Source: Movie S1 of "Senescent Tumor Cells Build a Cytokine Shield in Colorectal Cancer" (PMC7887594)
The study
The authors examine human colorectal cancer tissue, cultured cells and mouse tumours to ask how senescent tumour cells, and the chemokine CXCL12, relate to where T cells go. CXCR4 is the CXCL12 receptor.

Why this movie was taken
It tests the response of Jurkat T cells (a human T cell line) to recombinant human CXCL12 in a fibronectin-coated chemotaxis slide (µ-slide). Cells sit in the central channel and CXCL12 is added at one side. Transmitted-light live imaging, no fluorescent marker, recorded for 24 h in a CO2 incubator; no clock or scale bar is visible. Top left: a still diagram of the set-up. Top right: control, 0 ng/ml on both sides. Bottom left: 0 to 50 ng/ml. Bottom right: 0 to 1000 ng/ml (1 µg/ml). Each condition has two image panels; how the two differ is not stated. In the gradient panels the blue wedge rises to the right, the high-CXCL12 side. The dark strips and curved outlines in some panels are not labelled.

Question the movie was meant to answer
Does a CXCL12 gradient affect the movement of Jurkat T cells, and does the concentration matter?

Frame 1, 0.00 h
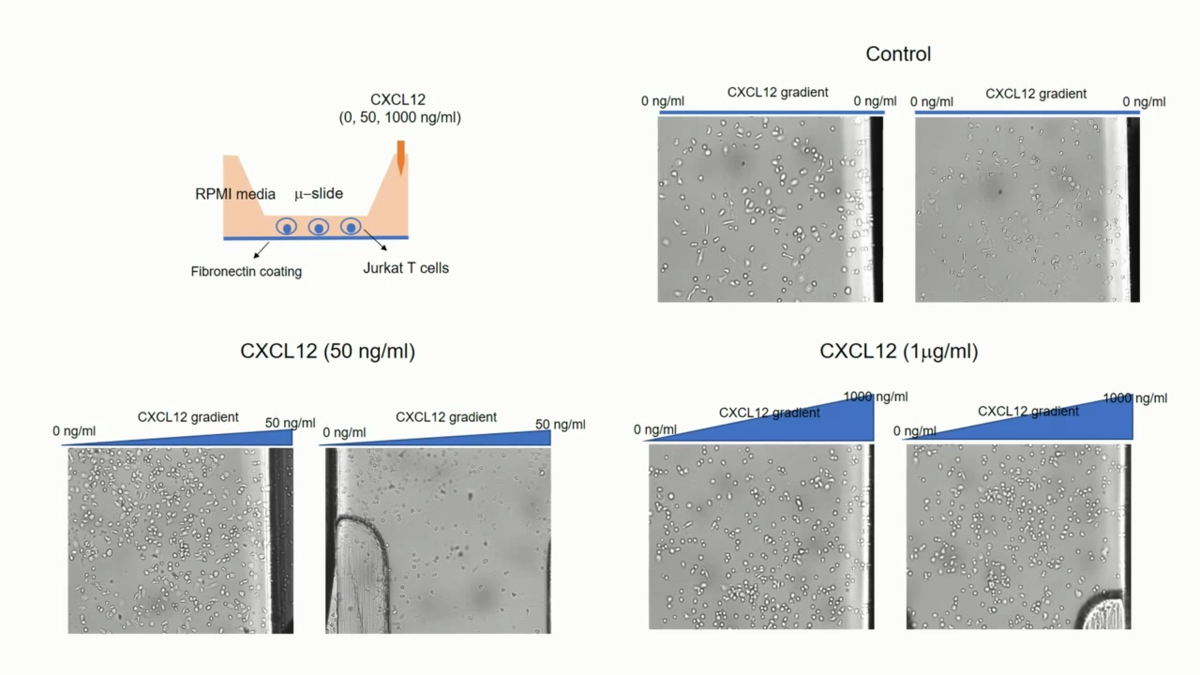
Jurkat T cells have settled on fibronectin, a matrix protein they can grip through integrins such as α4β1 and α5β1, and are about to be tested for how they read CXCL12. From other work, Jurkat cells carry CXCR4, a Gi-coupled receptor. When more receptors are engaged on one side of a T cell, Rac and PI3K signalling builds actin there, while myosin contracts the rear, so the cell crawls up the gradient. Concentration matters because receptors must be neither empty nor saturated to sense a slope. Jurkat cells climbed CXCL12 where it averaged 25 nM but moved almost at random, or slightly away, at 75 nM (PMC7231302). The control shows the cells' undirected motility.

At the start, the cells are spread across each field, singly or in small clusters, with no obvious accumulation on the CXCL12 side. Most are round, as weakly adherent lymphoid cells usually are, but some in every condition are elongated, so part of the population is probably already attached and polarised. The first 50 ng/ml panel is already denser at one end, at right angles to the gradient, so direction of travel will be more informative than crowding. The two control panels show the same cells at different focus, so the control is a single field. The curved outlines may be trapped bubbles, which could distort local gradients.

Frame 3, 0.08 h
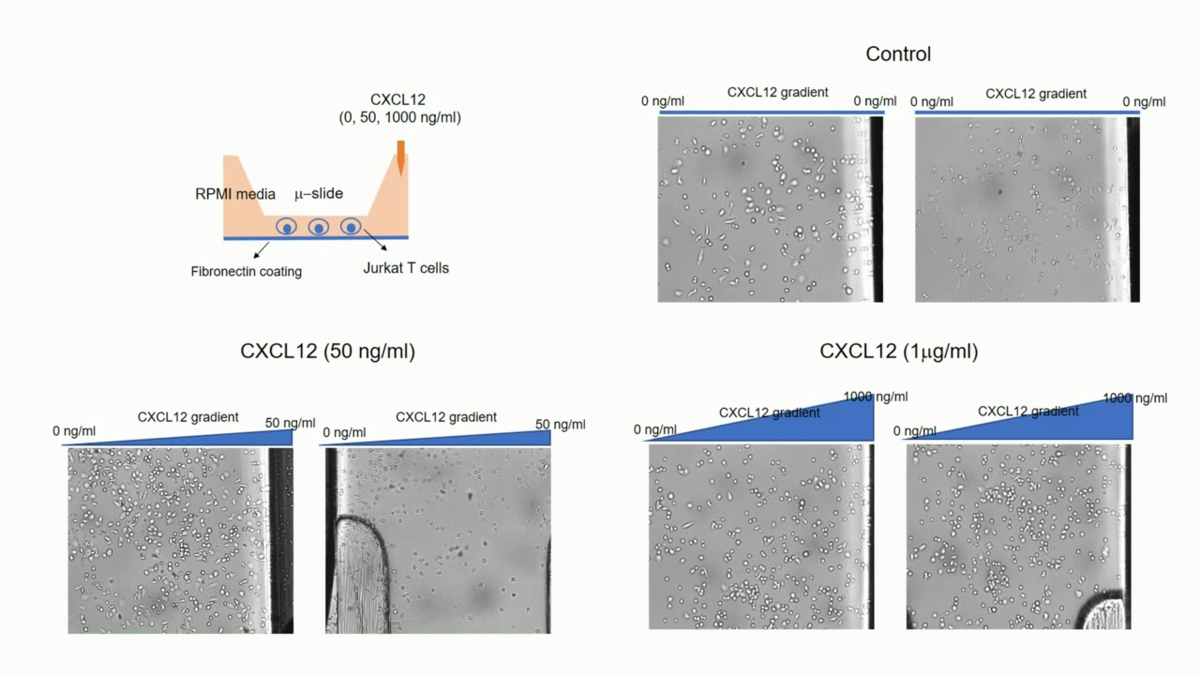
The Jurkat cells have not yet made a directional response. Over about five minutes, most keep their places relative to their neighbours in every condition, and the clusters in the 50 ng/ml and 1 µg/ml panels are still recognisable. Small shifts are clearest in the control and the first 1 µg/ml panel, where a typical cell moves about an eighth of its diameter, and are slightest in the first 50 ng/ml panel, where they have no direction. These movements fit local probing of the fibronectin through actin remodelling, though cells still settling or jostling passively could look the same.

The lack of drift says little about CXCR4 competence. In other work, CXCR4 triggers calcium and actin responses within seconds to minutes, whereas a chemokine of about 8 kDa needs roughly an hour to diffuse a millimetre. How long before the recording CXCL12 was added is not stated, so many cells may not yet face a stable slope. Even responding cells could have moved only a fraction of a body length.

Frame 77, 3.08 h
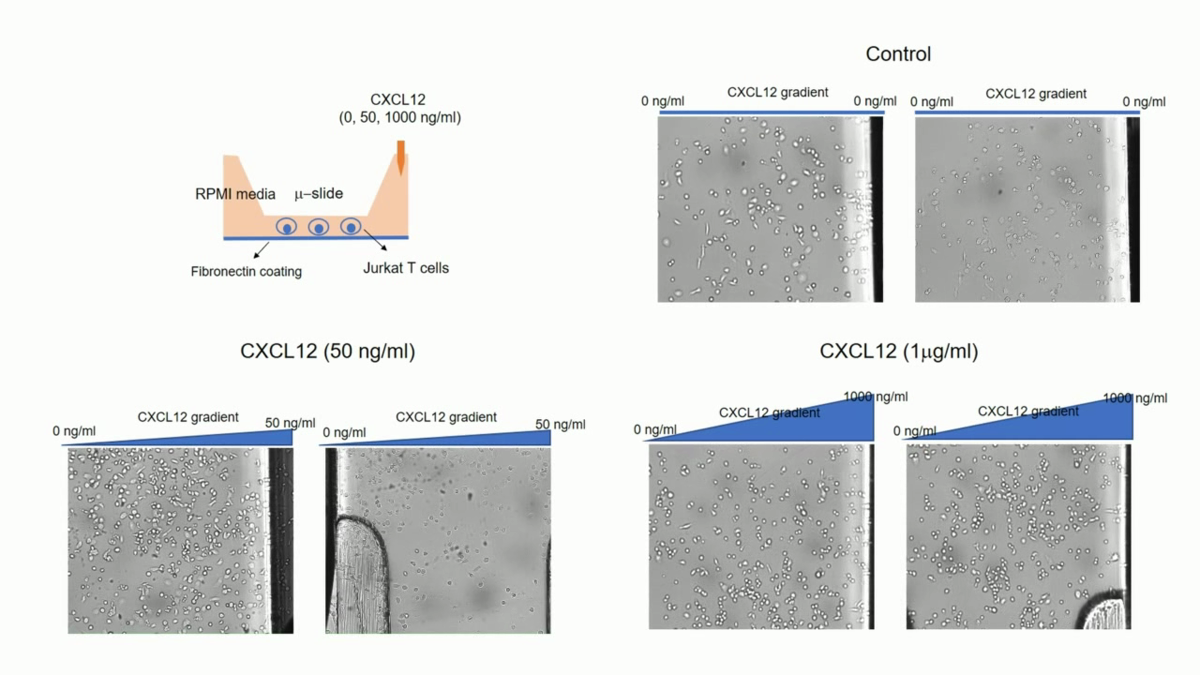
The Jurkat cells at 50 ng/ml are already moving up the CXCL12 slope, slowly but consistently. In the first panel, about a quarter of cells move more than half a cell diameter in an hour, and over 90% of those go toward the high side; the faint second panel shows the same. The whole population advances by only about a third of a diameter per hour, because many neighbours stay put, so the crowd looks much the same while individuals pass through it. In the control, cells also change shape and reposition, with at most a faint lean to one side, so fibronectin alone supports motility. At 1 µg/ml, cells move in all directions equally and the larger clusters stay in place.

Movement beside stationary cells and debris suggests crawling guided by CXCR4, since a current would probably carry loosely held cells together, though a weak flow acting only on poorly attached cells cannot be excluded. The bias is present within the first hour, so a usable slope had probably formed by then. At 1 µg/ml, saturation or desensitisation of CXCR4 could leave cells motile but unsteered.

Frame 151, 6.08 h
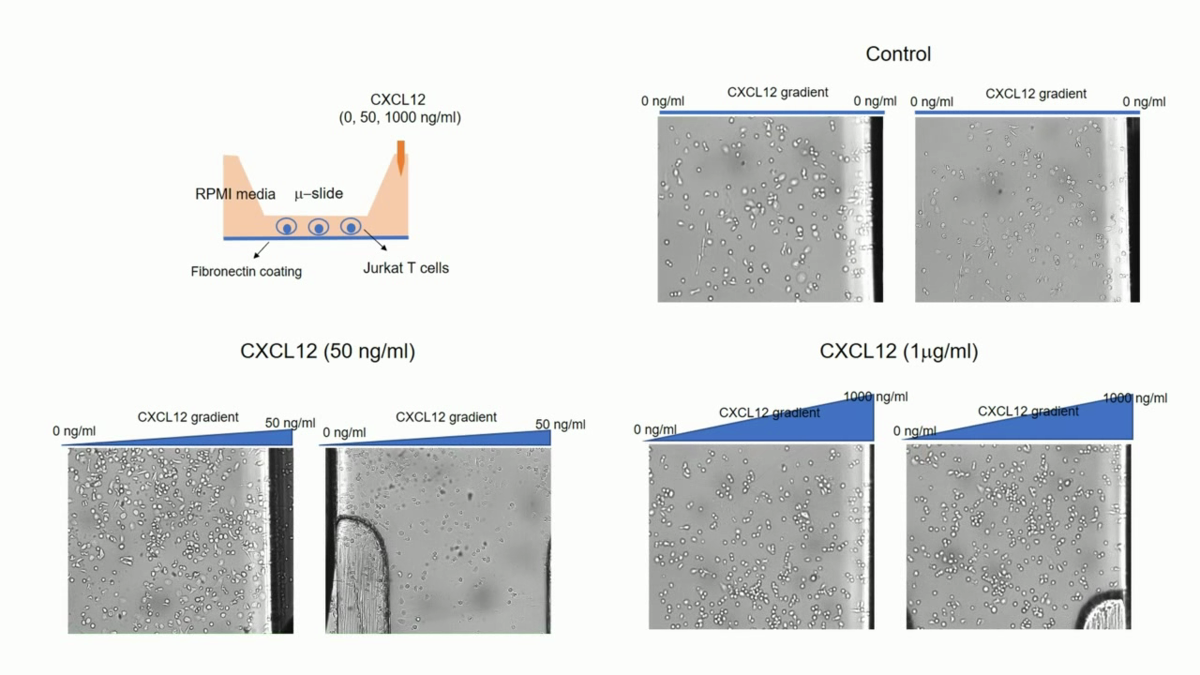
The Jurkat cells at 50 ng/ml keep advancing toward high CXCL12 while control and 1 µg/ml cells wander. In both 50 ng/ml panels, nine in ten of the cells that clearly move go up the slope, at an average population pace near a quarter to a third of a diameter per hour. The crowd barely changes shape, probably because newcomers enter from the low side as others pass into the edge zone on the high side. Control cells reposition without a shared heading. One long, thin control cell seen at 3 h remains in place at 6 h and has stretched further, so an elongated cell can be firmly anchored rather than migrating.

At 1 µg/ml, neighbours exchange but net movement is close to zero, and several groups persist, which fits cell–cell adhesion. Six hours should be ample for a slope to form, so slow diffusion is unlikely to explain the missing direction there. A concentration too high to read is a better candidate. From other work, Jurkat cells can be very motile yet nearly random in CXCL12 of high average concentration (PMC7231302).

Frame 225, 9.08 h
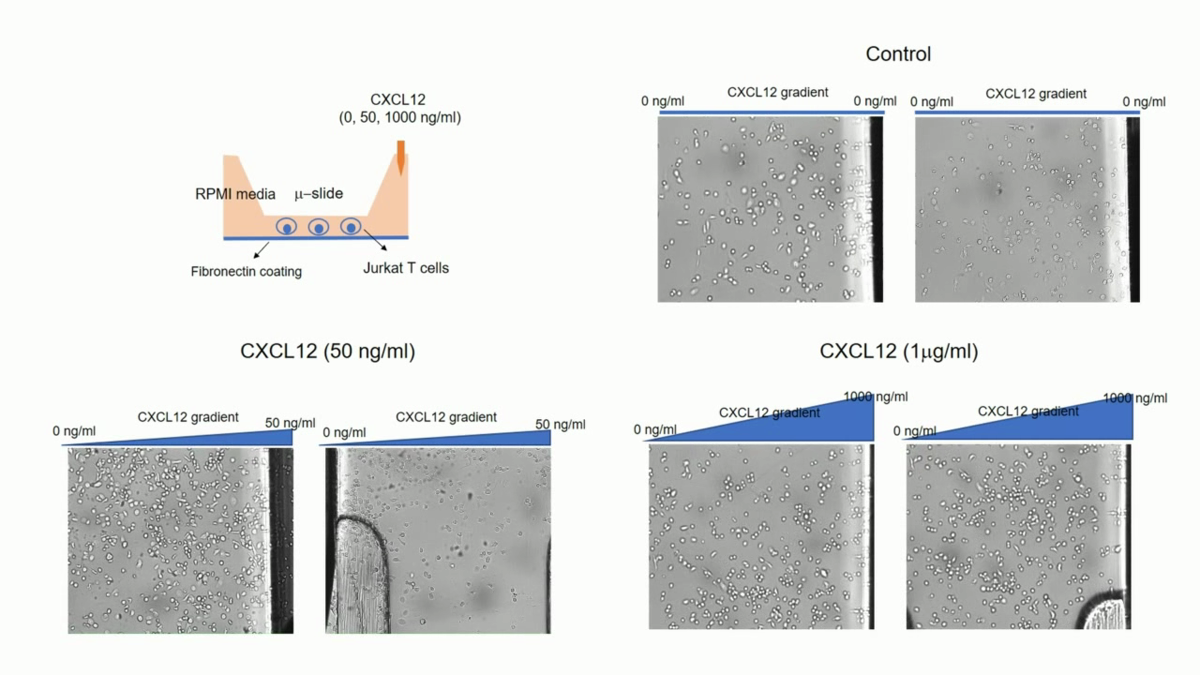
The Jurkat cells at 50 ng/ml are still climbing the CXCL12 slope at nine hours. About nine in ten clearly moving cells in both panels head for the high side. They pass between neighbours that hardly move, and switch between round and elongated on the way, as expected if crawling alternates with pauses. Cells still occupy the whole visible width because the average advance is only a small fraction of a diameter per hour. Control cells move as readily but without progress along the gradient axis, so motility does not require added CXCL12, whereas a shared direction here does accompany it.

At 1 µg/ml, the main groups persist and individual moves cancel out, with neither attraction nor repulsion.

The slope itself may be changing. In other work, CXCL12 binds fibronectin and serum proteases such as DPP4 inactivate it. The first 50 ng/ml population is advancing somewhat more slowly than in the first hours, which would fit a flattening gradient, but the second panel does not slow, so this is only a guess.

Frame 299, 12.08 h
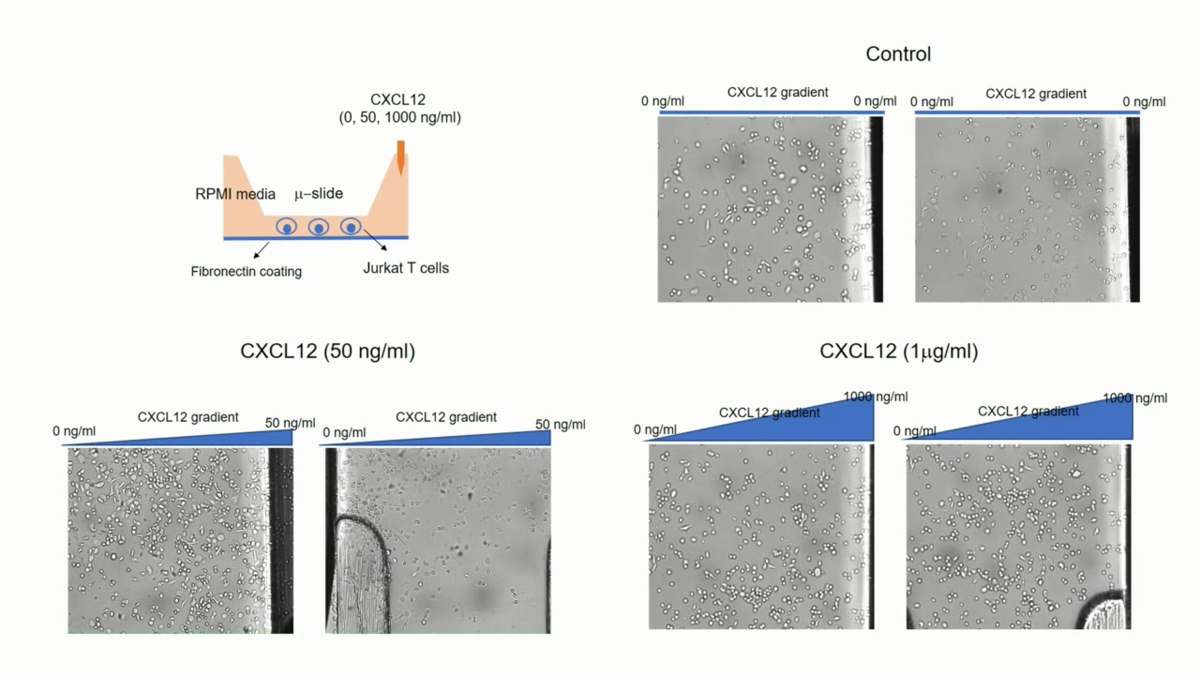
The Jurkat cells at 50 ng/ml continue to move up the CXCL12 slope, although more of them now also step back. About 83% of clearly moving cells in each panel go toward the high side. Elongated cells point in mixed directions, so the bias lies in where cells travel over an hour rather than in a uniform alignment. The first panel remains more crowded toward one end, at right angles to the gradient, but in much the same proportion as at the start. That unevenness was therefore probably set by how the cells were seeded.

Cell numbers have risen modestly in every condition since 0 h. Division could contribute, since Jurkat cells typically double in about a day or more, as could entry from outside the field.

Control cells keep rearranging with no clear net heading. The 1 µg/ml cells still form scattered groups, and their small moves roughly cancel, so the higher dose gives neither clear attraction nor repulsion by 12 h. Together this favours a dose-dependent reading of CXCL12 rather than a general inability of these cells to chemotax.

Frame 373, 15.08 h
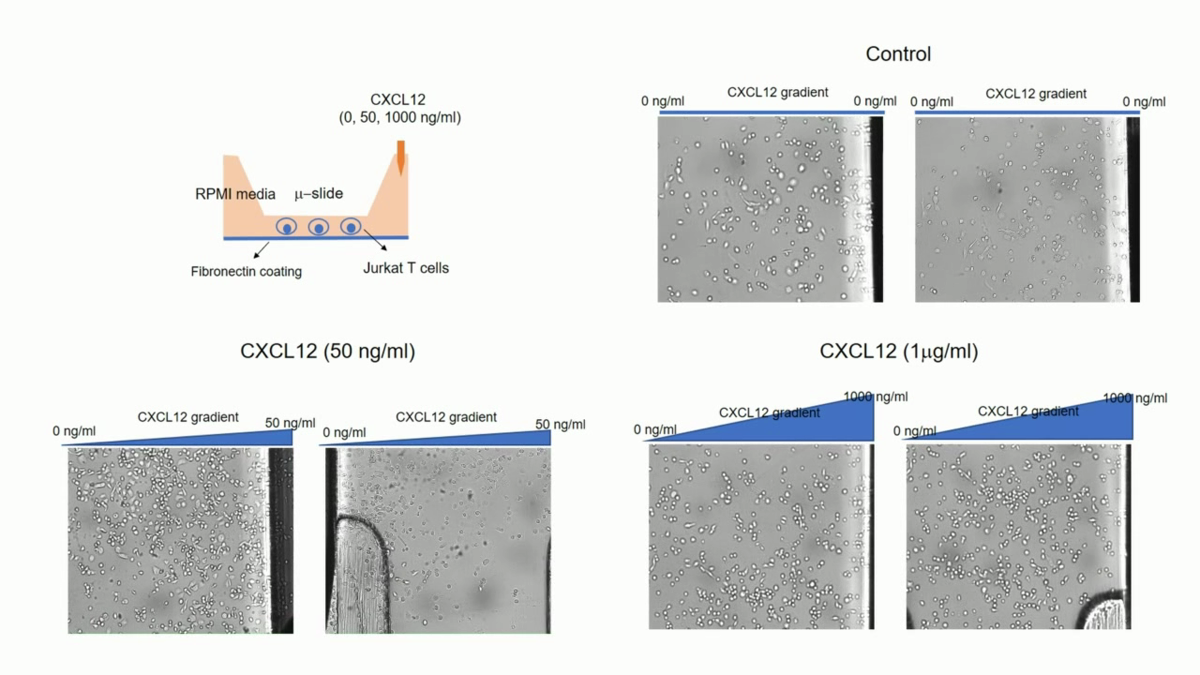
The Jurkat cells at 50 ng/ml keep making progress up the CXCL12 slope, with about four in five clearly moving cells in both panels going toward the high side. Round and elongated forms coexist and many cells stay put, so the population mean is slow. Over the 15 h so far it amounts to only about three cell diameters in the first panel, which explains why no dramatic heap forms. The uneven crowding at right angles to the gradient persists, as expected from its presence at the start.

Crowding alone would mislead here. The share of cells nearest the high side has risen slightly at 50 ng/ml, but it has also risen in the control, where individual cells show no directional bias. Local division or entry from the edge could produce that. Individual direction therefore separates the conditions better than density.

At 1 µg/ml, cells rearrange without collecting at or clearly leaving the high side. Their movement resembles the control in direction, which is expected if receptor occupancy is too even from front to back to steer the cell.

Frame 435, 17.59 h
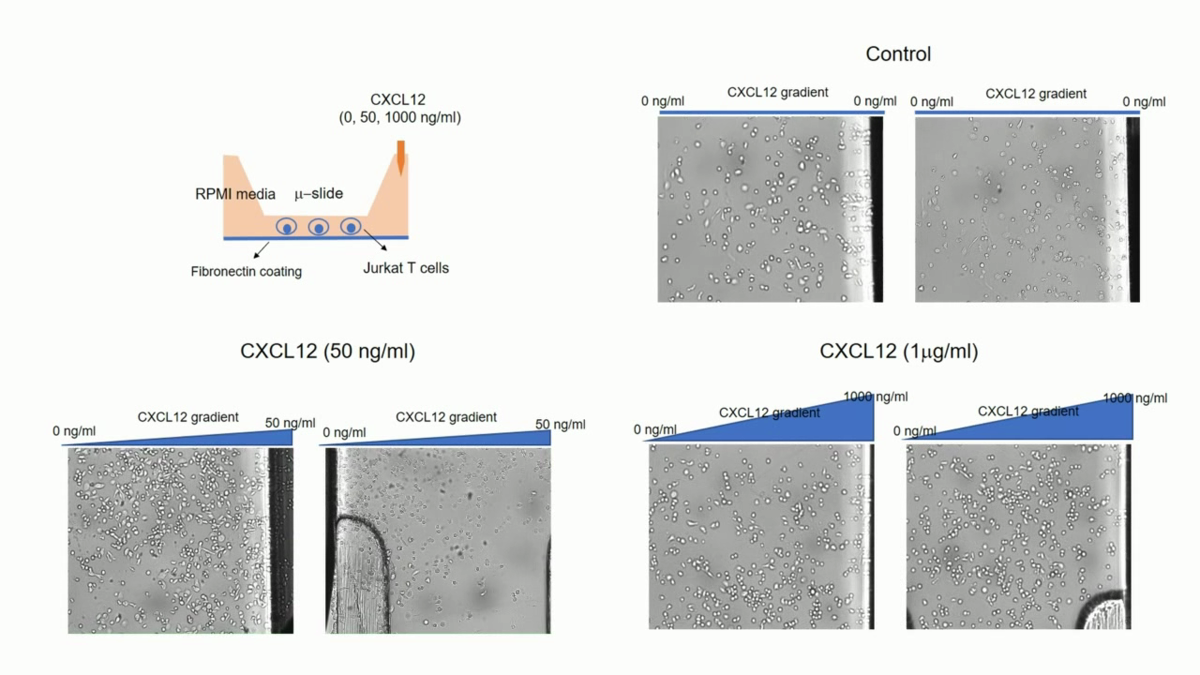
The Jurkat cells at 50 ng/ml are still travelling toward high CXCL12, with roughly 85% of clearly moving cells in both panels going up the slope, while neighbours remain in place. Chemotactic signalling has therefore not been exhausted by long exposure at this dose. The crowding at right angles to the gradient persists.

In the first control panel, cells are also unevenly distributed, with more in the middle and on the right than at the lower left. Modest crowding on one side can therefore occur without added CXCL12, and the control cells' moves have no matching direction.

At 1 µg/ml, groups regroup without net drift, and fewer cells move appreciably than in the control, about one in eight per hour against one in four. Prolonged high-dose exposure might restrain motility through CXCR4 desensitisation or a stop signal; dimeric CXCL12, which can form at high concentration, slowed human lymphoblastoid T cells in other work (PMC8794816). Denser cell contacts could do the same. Elongated cells are about as common at this dose as elsewhere, so shape gives no clear dose effect.

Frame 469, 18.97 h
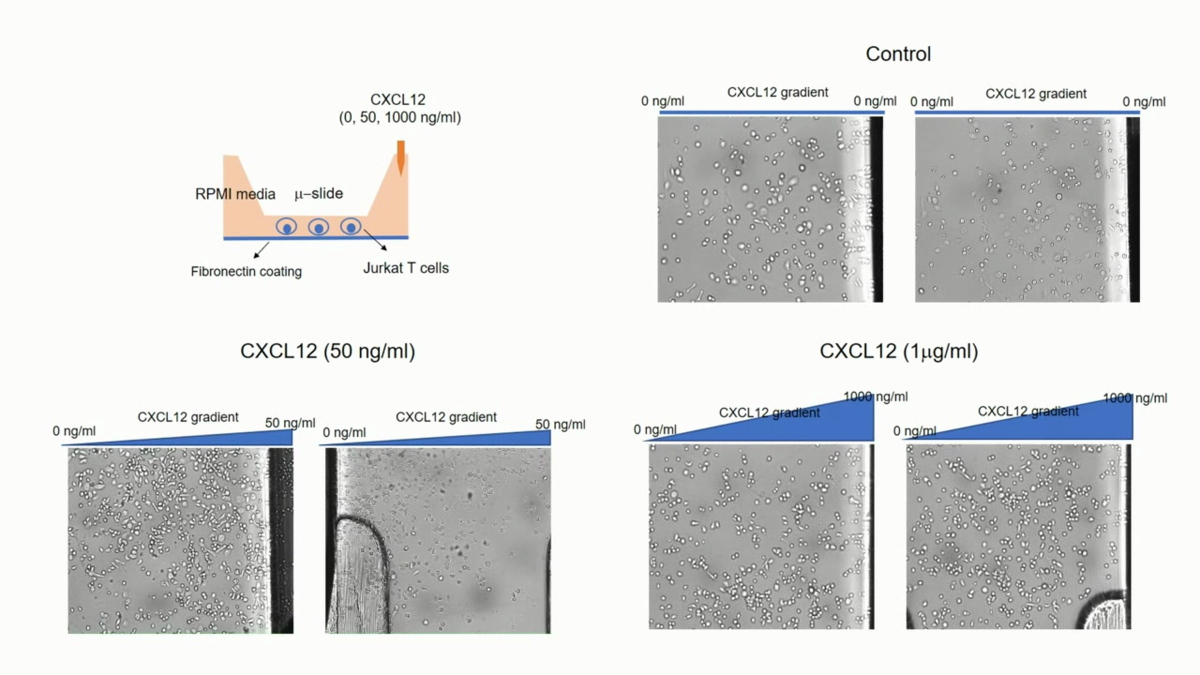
The Jurkat cells at 50 ng/ml gain a little more ground toward CXCL12 over these 80 minutes. Three-quarters or more of the clearly moving cells in both panels go up the slope, while others shift and change outline without leaving their neighbours. Individual position turns over faster than the crowding at right angles to the gradient, which stays put. Some cells evidently hold a heading long enough to travel, and the rest pause or stay anchored.

At 1 µg/ml, scattered groups remain recognisable with only local rearrangement and no preferred direction, and control cells also reposition locally. Slow turnover of these groups fits cell–cell contacts or weak traction, and neither requires CXCL12.

The second 50 ng/ml panel is faint, probably partly out of focus, and a bubble-like outline occupies part of its low-CXCL12 side, where it could distort the slope. Its cells nevertheless move in the same direction as those of the first panel. This supports a shared cue along the channel, although a flow along the same axis would need a tracer to rule out.

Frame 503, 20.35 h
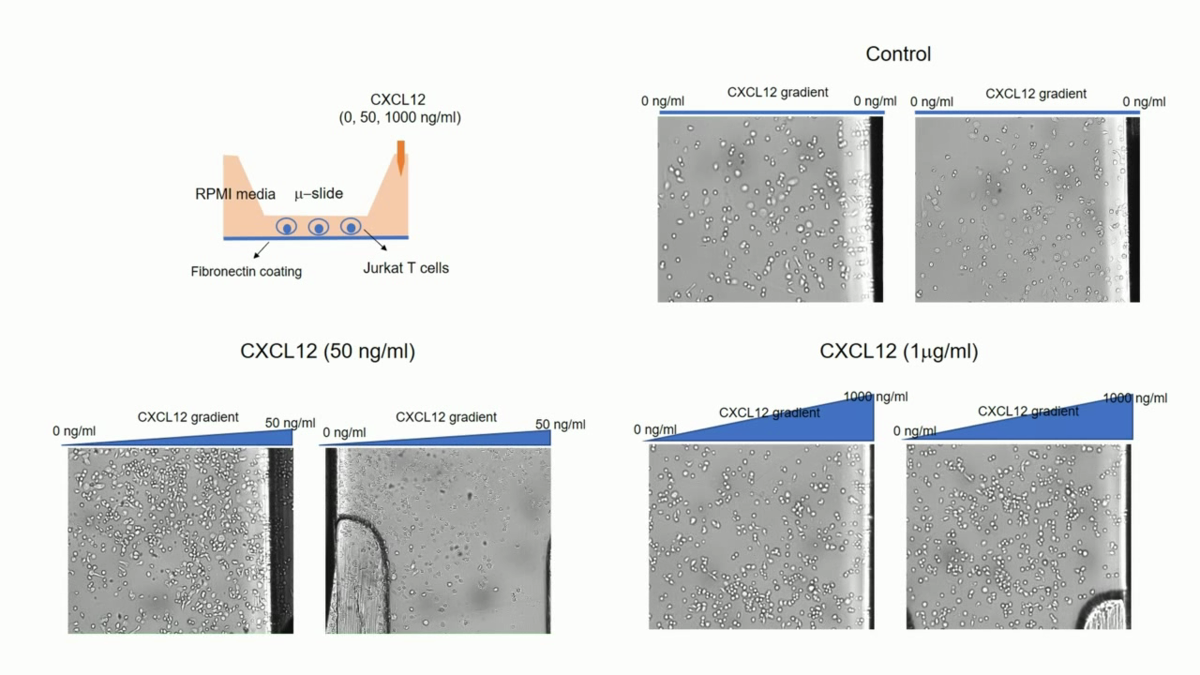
The Jurkat cells at 50 ng/ml go on turning over their shapes and contacts while more of them move toward CXCL12 than away, about three in four movers in the first panel and nearly all in the second. Small groups within the crowd loosen and re-form, elongated cells sit among round ones, and the crowding at right angles to the gradient stays. At 1 µg/ml the scattered groups are largely the same, and control cells reposition, some of them elongated, without a shared heading.

The contrast lies in directional bias more than in the ability to move. Control cells are about as likely to move as those in the first 50 ng/ml panel, but turn equally to either side. This suggests that CXCL12 at the low dose mainly steers a motor that fibronectin already permits, through uneven CXCR4 signalling across the cell. The weaker bias in the first panel than in the early hours could mean a flattening slope or partial desensitisation. Cells that remain active this late are evidently not failing simply from loss of viability.

